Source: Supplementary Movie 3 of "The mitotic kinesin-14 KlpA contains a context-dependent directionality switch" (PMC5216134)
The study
The authors purify recombinant KlpA, a mitotic kinesin-14 motor from the fungus Aspergillus nidulans, and use TIRF microscopy in vitro to test whether and in which direction it moves on microtubules in different assay arrangements. No cells are filmed.

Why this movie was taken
It is the motility assay on single microtubules at relatively high motor input (4.5 nM or more), with ATP. Full-length KlpA carries an N-terminal GFP (green). Taxol-stabilised microtubules labelled with HiLyte 647 (shown red) are fixed to the coverslip and polarity-marked: dim minus end, bright plus end. Top panel: microtubules; middle: GFP-KlpA; bottom: overlay. The white arrowhead marks the plus end of the microtubule used for the paper's kymograph. One frame per second, 100 ms exposure, for 5 min; clock in min:sec. Scale bar 5 µm.

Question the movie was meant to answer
How does GFP-KlpA behave on single immobilised microtubules; does it show net movement, and if so in which direction, and how is its signal distributed along the microtubule over time?

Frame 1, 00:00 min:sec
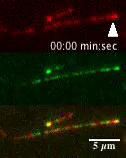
GFP-KlpA already coats the lattice of the main microtubule and is most concentrated at its plus end, the arrowhead-marked tip, so the motor was bound before the clock started.

KlpA is a kinesin-14. In this family, two chains typically pair through a coiled coil, with ATP-hydrolysing motor domains at the C-terminus and an N-terminal tail that can hold a microtubule independently of ATP. In spindles, this lets kinesin-14s crosslink and slide microtubules, opposing kinesin-5. Most kinesin-14s studied are minus-end directed, and many are poorly processive as single dimers. Here ATP powers the motors while taxol keeps the fixed tracks from growing or shrinking, so any net shift in GFP should reflect motor binding, release or movement rather than tubulin turnover.

The shorter microtubule above serves as an internal control: its bright, presumably plus, end points the opposite way and also carries the strongest KlpA spot. Enrichment therefore seems to follow microtubule polarity rather than flow. Along the main shaft KlpA is patchy and weaker, with brighter clusters near the tip. This pattern could come from plus-end-directed transport with slow release, or from preferential binding to the differently labelled end segment. One frame cannot separate these; directed movement of clusters and growth of the end signal would favour transport.

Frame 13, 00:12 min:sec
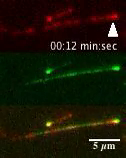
KlpA is accumulating at the plus end of the main microtubule: over 12 s the GFP cap at the marked tip becomes brighter and longer, while the microtubule itself does not change. The clusters that lay just behind the tip close the gap and merge with the cap within the first several seconds. Farther back, patches shift the same way at roughly 0.1-0.2 µm/s, though crowding prevents following any one for long.

This favours net plus-end-directed movement with slow release at the end, unusual for a kinesin-14, over a fixed preference for the end segment, although direct binding there could still contribute. The shaft does not empty behind the moving clusters, so motors from solution are probably landing along it and replenishing the stream. Its smoother look may partly be video compression.

On the shorter, oppositely oriented microtubule, KlpA stays concentrated at the presumed plus end without clear growth. A separate spot beside it does the opposite: it shifts more than 1 µm toward the presumed minus end by 00:10, dimming as it goes. Its direction suggests that KlpA does not always move plus-endward, but so faint a spot could also be more than one motor landing in turn.

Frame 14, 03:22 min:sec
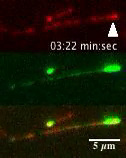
KlpA is piling up at the plus end faster than it leaves. Over these 190 s the cap on the main microtubule roughly doubles in length, from about 1.3 to nearly 3 µm, mostly by extending back along the lattice from the marked tip. This fits a traffic jam, with arriving motors probably stalling behind others that release slowly. Tail-mediated clustering could help hold them. The display is near saturation, so glare may exaggerate the cap's size and its brightness cannot give motor number.

The shaft is now dimmer but still carries KlpA, including faint patches far from the plus end, so landing probably continues. Motors being swept tipward, a falling supply from solution or GFP bleaching could each explain the dimming, but bleaching cannot explain the growing cap.

The shorter, oppositely oriented microtubule now also shows a larger plus-end spot and a nearly bare lattice. Its lack of growth earlier was therefore only a matter of time, and polarity-directed transport gains support.

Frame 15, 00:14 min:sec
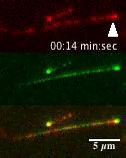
KlpA has not dispersed from the plus end. The clock is back at 00:14, two seconds after the 00:12 view, so the 03:22 view was out of order and this frame shows the accumulation at an early stage. The cap is compact, about 1.2 µm long, while the shaft carries a nearly continuous row of KlpA patches, brighter than at 03:22.

Read in true order, KlpA goes from mostly spread along the lattice to mostly held at the tip. The cap's outer edge stays near the microtubule end while its rear edge backs up about 1.5 µm in 188 s, averaging roughly 8 nm/s. That is far slower than the 0.1-0.2 µm/s of the patches, as expected if a queue lengthens as motors join its rear.

The shorter microtubule now carries two faint KlpA spots on its shaft, one of them close to the presumed minus end. Since a spot left the plus-end side in the first 10 s, the outer one may be that KlpA still travelling minus-endward, but a fresh landing would look the same.

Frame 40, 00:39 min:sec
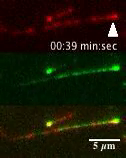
KlpA keeps streaming toward the plus end, and the traffic on the main microtubule is now uneven enough to show its direction. A patch on the shaft draws closer to the tip between about 00:26 and 00:35, at very roughly 0.2 µm/s. By 00:39 the stretch of lattice nearer the minus end is dimmer, while denser KlpA fills the shaft ahead of it. Bleaching alone would not produce a patch that advances, so ATP-driven walking is the better explanation. Each patch could be several motors moving together or a cluster, and its brightness cannot tell which.

The cap extends only slightly rearward, from about 1.2 to 1.3–1.4 µm, and keeps its place at the tip, consistent with arrivals slowly lengthening a queue.

On the shorter microtubule, a faint KlpA spot settles at the presumed minus end by about 00:24 and is still there at 00:39, while the plus-end spot persists and enlarges. KlpA spots lay progressively nearer that end over the preceding seconds, so the occupant may have travelled there minus-endward, though the signal is too weak to rule out separate landings.

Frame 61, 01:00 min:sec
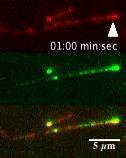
KlpA traffic is drawing away from the minus-end side of the main microtubule. Between 00:39 and 00:50 the faint rear of the stream advances nearly 2 µm tipward, at 0.15–0.2 µm/s. The rear of the denser stretch is roughly 3 µm further forward by 01:00, though it hardly advances after 00:50. The cap lengthens to about 1.5 µm, so arrivals still outpace release. Faint KlpA reappears on the cleared distal lattice by 01:00, probably from new landings.

A bright KlpA particle breaks this pattern. It appears on the rear shaft at 00:55 and by 01:00 lies about 0.5 µm closer to the minus end, having advanced at roughly 0.1 µm/s without a visible backstep. It is probably an oligomer or aggregate that landed from solution. Its steady course suggests minus-end-directed walking more than tail-mediated diffusion, but five seconds is too short to be sure.

On the shorter microtubule the plus-end spot persists. KlpA holds the minus end until about 00:58 and then disappears, through release or bleaching.

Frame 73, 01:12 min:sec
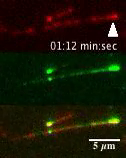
KlpA keeps queuing at the main microtubule's plus end: the cap extends rearward to about 1.8 µm while the dense stretch behind it thins. Fainter KlpA now covers more of the lattice toward the minus end, again suggesting fresh landings.

The bright particle keeps going the other way. It slides another 0.9 µm or so toward the minus end at a nearly constant 0.08 µm/s, under half the stream's speed and without visible reversals. Diffusion should wander both ways, so this favours slow minus-end-directed transport. KlpA in a cluster may be unable to hold the same track with its tails, leaving the motor domains to walk in the family's usual direction. Losing the tail alone leaves single KlpA mostly diffusing in other work (PMC11055046), so the number of motors probably matters too, as in the processive minus-end clusters of human HSET (PMC6037785). That remains a guess from one particle.

On the shorter microtubule, a KlpA spot on the shaft shifts toward the plus end from 01:02 to 01:07; by 01:10 a spot lies slightly back toward the minus end, either the same KlpA reversing or a new arrival. The plus-end spot persists.

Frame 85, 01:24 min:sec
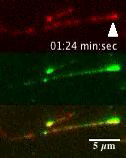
KlpA keeps feeding the plus-end queue: on the main microtubule the cap reaches back from about 1.8 to 2.2 µm while its outer edge stays at the tip. Behind it, the dense stretch breaks into weaker, more evenly spread patches. Arriving motors are probably absorbed into the cap faster than new landings rebuild the stream, although bleaching would also dim the shaft.

The bright particle still heads toward the minus end, covering about 0.7 µm, but less steadily than before. It barely moves for about 4 s, then resumes at roughly 0.08 µm/s without visible backsteps. Pausing and resuming in the same direction still favours biased transport over diffusion. It has now reached a stretch where the tubulin label almost disappears, so I cannot tell whether this is the track's minus end or just dim lattice.

On the shorter microtubule, a faint KlpA spot on the shaft moves about 0.7 µm toward the presumed minus end between 01:18 and 01:23. Not everything on this lattice is therefore feeding the plus-end spot, which persists, though so weak a signal could also be successive landings.

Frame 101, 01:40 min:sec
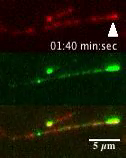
KlpA keeps moving in two directions on the main microtubule. The bright particle travels another 1.0 µm or so toward the minus end, averaging about 0.06 µm/s with no visible backstep or long pause. Together with its earlier path, this makes one-way transport more likely than diffusion, although which part of the cluster drives it remains a guess.

The particle is now well inside the stretch where tubulin label is faint and has kept going, so its position at 01:24 was not the track's minus end. Faint KlpA lies on the labelled stretch beyond without building a cap at the bright tubulin spot there, suggesting dim but continuous lattice, though an abutting microtubule is possible.

At the plus end, the cap stays about 2.2–2.3 µm long, so arrivals and release may be nearly balanced for now. Changing patches along the shaft suggest continued landing and tipward traffic. The shorter microtubule keeps its plus-end spot, and a faint KlpA spot again occupies its presumed minus end from about 01:36.

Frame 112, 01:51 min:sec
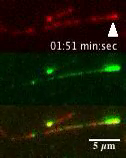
KlpA is still being carried to both ends of the main microtubule. The bright particle moves another 0.9 µm or so toward the minus end, at a fairly steady 0.08-0.09 µm/s with no clear pause or backstep, close to its earlier running speed. It dims on the way, probably through bleaching or loss of motors, yet its pace holds. It now reaches the labelled lattice beyond the dim gap, and its steady travel through the gap supports a continuous track.

At the plus end, the cap starts growing again, from about 2.3 to 2.6 µm and mostly rearward, so the near balance I suggested was at most a brief lull. Weak KlpA also reappears on lattice the particle has passed, probably new landings, but these patches change too quickly to give a direction. The shorter microtubule keeps its plus-end spot, and the faint KlpA at its minus end is still in place.

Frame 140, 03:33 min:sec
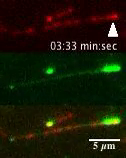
KlpA is still delivered to both ends of the main microtubule, but the plus-end queue now grows more slowly. Between 02:00 and 02:10 a shaft patch advances tipward at roughly 0.15-0.2 µm/s and by 02:14 reaches the rear of the cap. The cap lengthens only from about 2.6 to 3 µm over 102 s, near 4 nm/s against roughly 14 nm/s before, so my 8 nm/s average hid a slowdown. Fewer arrivals probably bring the queue closer to balance with release.

The bright particle runs minus-endward at about 0.09 µm/s until 02:14. If the faint spot at 03:33 is the same particle, it moved only 1.4 µm further and now sits where tubulin label ends, suggesting it reached the minus end and stayed; a long pause is also possible.

A faint, unbroken KlpA line now spans the tubulin gap, supporting a single track. The shorter microtubule keeps its plus-end spot.

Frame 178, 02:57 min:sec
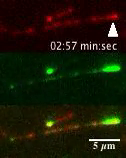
The bright KlpA particle has reached the minus end of the main microtubule and stays there. The 03:33 view was out of order, and the clock has returned to the time before it. The particle lies only about 0.2 µm short of its final position at 02:25, stops at about 02:28 and then holds still, matching its place at 03:33. This settles my doubt about a single long-travelling particle, and an end-stop now fits better than a mid-lattice pause, since tubulin label ends there. It probably runs out of track and releases slowly, though sticking to the glass is possible.

Plus-end-directed traffic continues in batches. KlpA just behind the cap joins it by 02:44, leaving a bare stretch. The next patches advance at very roughly 0.15–0.2 µm/s and largely refill that stretch by 02:57. KlpA that appears toward the minus end at about 02:41 is probably a landing that starts a later batch. The cap lengthens only from about 2.6 to 2.9 µm, so sparse arrivals still slightly exceed release. The shorter microtubule keeps its plus-end spot, with a brief faint KlpA signal beside it at 02:38.

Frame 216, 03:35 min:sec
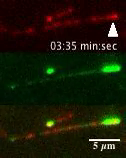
KlpA still walks to the plus end of the main microtubule, but arrivals now barely exceed release. Early in the interval, a shaft patch advances about 0.7 µm in 6 s (roughly 0.1 µm/s, slightly slower than earlier patches), and KlpA just behind the cap closes in on its rear. The cap lengthens only from about 2.9 to 3.1 µm over 38 s, a gain close to its glare-blurred edge.

Later, discrete patches give way to a faint, nearly continuous line, with brief gaps that refill. This is probably a sparse stream of motors landing at many sites, rather than batches. Compression may smooth it, and I can no longer read direction from it.

The particle at the minus end stays put for the whole interval, about a minute since stopping. Slow release at the track's end still fits, but such stillness does not exclude sticking to the glass.

The shorter microtubule keeps its plus-end spot, with faint KlpA on its lattice around 03:10, probably new landings.

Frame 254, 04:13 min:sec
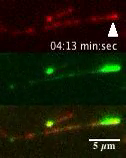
KlpA now also moves away from the plus end of the main microtubule. At 03:51 a patch lies just behind the cap; it then runs toward the minus end for nearly 5 µm, at about 0.23 µm/s without a lasting stop, and fades into the shaft signal by about 04:12. It is no brighter than ordinary shaft patches and almost three times as fast as the bright particle, so minus-end travel is not confined to one large aggregate. Such a long straight run is unlikely from diffusion. It may be a small group of KlpA held mainly by its motor domains, but that is a guess.

Meanwhile another patch advances about 1.3 µm tipward between 03:51 and 04:00, so the lattice carries traffic both ways. The cap stays close to 3.1 µm until about 04:07, when arrivals and release look nearly balanced. By 04:13 its rear has become a tapered tail, extending it to about 3.4 µm, just after KlpA gathered behind it. Newcomers may be joining the queue before packing densely, though one frame cannot show that the gain will last.

The particle at the minus end has not moved for about 100 s and keeps its brightness apart from momentary flicker, so sticking to the glass remains possible. The shorter microtubule keeps its plus-end spot, with faint KlpA on its lattice at 03:54 and 04:13.

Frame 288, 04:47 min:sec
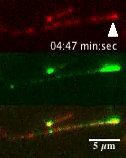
KlpA still walks to the plus end of the main microtubule, and the queue there is close to balance. The cap's tapered rear, which I doubted at 04:13, persists: the cap lengthens only from about 3.4 to 3.5 µm, within its glare. On the shaft, KlpA that brightens at 04:15, close to where the minus-end-directed patch had faded, probably advances about 3 µm tipward by 04:30, unevenly and near 0.2 µm/s on average. It could be the same KlpA turning round or a new landing. By 04:41, KlpA fills the lattice up to the cap, then thins again by 04:47. Late motors thus seem to walk about as fast as early ones, so the slower cap growth probably reflects fewer arrivals rather than slower stepping.

The particle has held the minus end for over two minutes without clear fading. Its absence from the 04:47 overlay is not release: the GFP panel still shows it, and that overlay repeats the 01:10 view, so its apparent shaft particle and shorter cap are not new events.

The shorter microtubule keeps its plus-end spot, with faint KlpA recurring on its lattice.

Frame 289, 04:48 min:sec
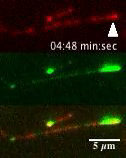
KlpA's distribution hardly changes in this one second, as expected: at 0.1-0.2 µm/s a motor would cover no more than about 0.2 µm, near the limit of what can be followed here. The plus-end queue on the main microtubule stays about 3.5 µm long, and a thin line of KlpA still runs up to it. The particle still sits at the minus end. The overlay again agrees with the GFP panel on both, confirming that the shorter cap and shaft particle in the 04:47 overlay did not reflect release or new movement.

On the shorter microtubule, a faint KlpA spot appears at the presumed minus end, in both the GFP panel and the overlay. The nearest faint signal at 04:47 lay over 1 µm away, too far to walk in a second at the speeds seen here, so this is probably a new landing. One frame cannot show whether it will stay or head for the plus-end spot, which persists.

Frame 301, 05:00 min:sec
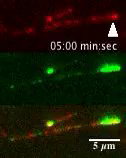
KlpA is still walking to the plus end of the main microtubule as the five minutes end, but the queue no longer measurably grows. The cap stays near 3.5 µm, its rear edge varying by only a few tenths of a micrometre, so arrivals and release are roughly balanced. On the mid-shaft, a KlpA patch moves about 1 µm tipward between 04:54 and 05:00, near 0.17 µm/s if it is the same one, as fast as early traffic. Nearer the minus end, separate KlpA patches stand out by 04:56–05:00, probably new landings, though smoothing may have hidden some earlier.

The particle holds the minus end to the last frame, with no fading beyond its earlier fluctuations, so whether it is track-bound or stuck to glass stays unresolved.

On the shorter microtubule, the KlpA spot that appeared at 04:48 is lost by 04:50, a brief visit with no readable direction. The faint spot at 05:00 lies almost 1 µm beyond the labelled tubulin, so it may be on glass. The plus-end spot persists.

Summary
KlpA motors bind along fixed, taxol-stabilised microtubules. Most walk toward the plus end, probably powered by ATP, where slow release leaves them queuing. At 00:00 KlpA coats most of the main microtubule and is densest at the marked tip. By 00:39 the rear of the stream is drawing tipward, and patches on the shaft advance at roughly 0.1–0.2 µm/s.

The plus-end cap lengthens backward along the lattice, from about 1.2 µm at 00:14 to 2.2 µm at 01:40, 3.1 µm at 03:35 and nearly 3.5 µm at 05:00. Growth slows although late patches still move at early speeds, so fewer arrivals probably bring the queue near balance with release. The shaft dims through clearance, reduced supply, bleaching or some mixture, while faint patches keep landing.

A minority goes the other way. One bright particle travels minus-endward from 00:55 and stops near 02:28 at the end of the labelled lattice. A fainter patch leaves the rear of the cap at 03:51 and runs nearly 5 µm minus-endward by 04:12. A shorter, oppositely oriented microtubule gathers KlpA at its own presumed plus end, with faint KlpA also lingering at its minus end (about 00:24–00:58 and 01:36–02:00).

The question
GFP-KlpA does show net movement, mainly toward the plus end. The movie answers this clearly for the population: patches advance tipward (00:26–00:35, 02:00–02:10, 04:54–05:00), the stream's rear clears (00:39–00:50), and the cap lengthens (00:14, 01:40, 03:35, 05:00). Its signal changes from lattice-wide with a bright tip to mostly a plus-end cap with sparse shaft traffic. The oppositely oriented microtubule argues against flow.

It answers only partly for individual motors: crowding hides single runs, saturation prevents counting, and no ATP-free control is shown. The paper's companion movies help. Sparse full-length KlpA also runs to the plus end, at about 0.3 µm/s, while tailless KlpA mostly diffuses and builds no plus-end cap, so a simple preference for the bright end is unlikely. The minus-end runs show that movement is not uniformly plus-ended.

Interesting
1. KlpA sometimes runs minus-endward: a bright particle over about 7.7 µm at roughly 0.08 µm/s, and a dim patch at about 0.23 µm/s. Clustering might change direction by keeping tails off the track while many motors supply processivity, but the dim patch shows that great brightness is not required. I am sure of the particle, fairly sure of the patch, unsure of the cause. Tests: two-colour KlpA, controlled oligomerisation and tail-deleted motors, with subunit counting and a check for bound tubulin.

2. The longer microtubule builds a several-micrometre cap, the shorter one only a compact spot. The lattice could act as an antenna, with longer tracks collecting more motors, as proposed for kinesin-8. With two microtubules this is tentative. Test: measure cap growth against length and motor concentration, below camera saturation.

3. KlpA remains at plus ends for minutes while cap growth slows. Either individual motors hold on, perhaps through tail contacts, or they exchange continuously; a spindle motor could use such retention to crosslink or focus ends. The patch leaving the cap's rear at 03:51 hints that exchange can include walking away, although it may have landed there. Persistence is clear, mechanism unknown. Tests: photobleach the cap, wash out free motor, and compare tail mutants.

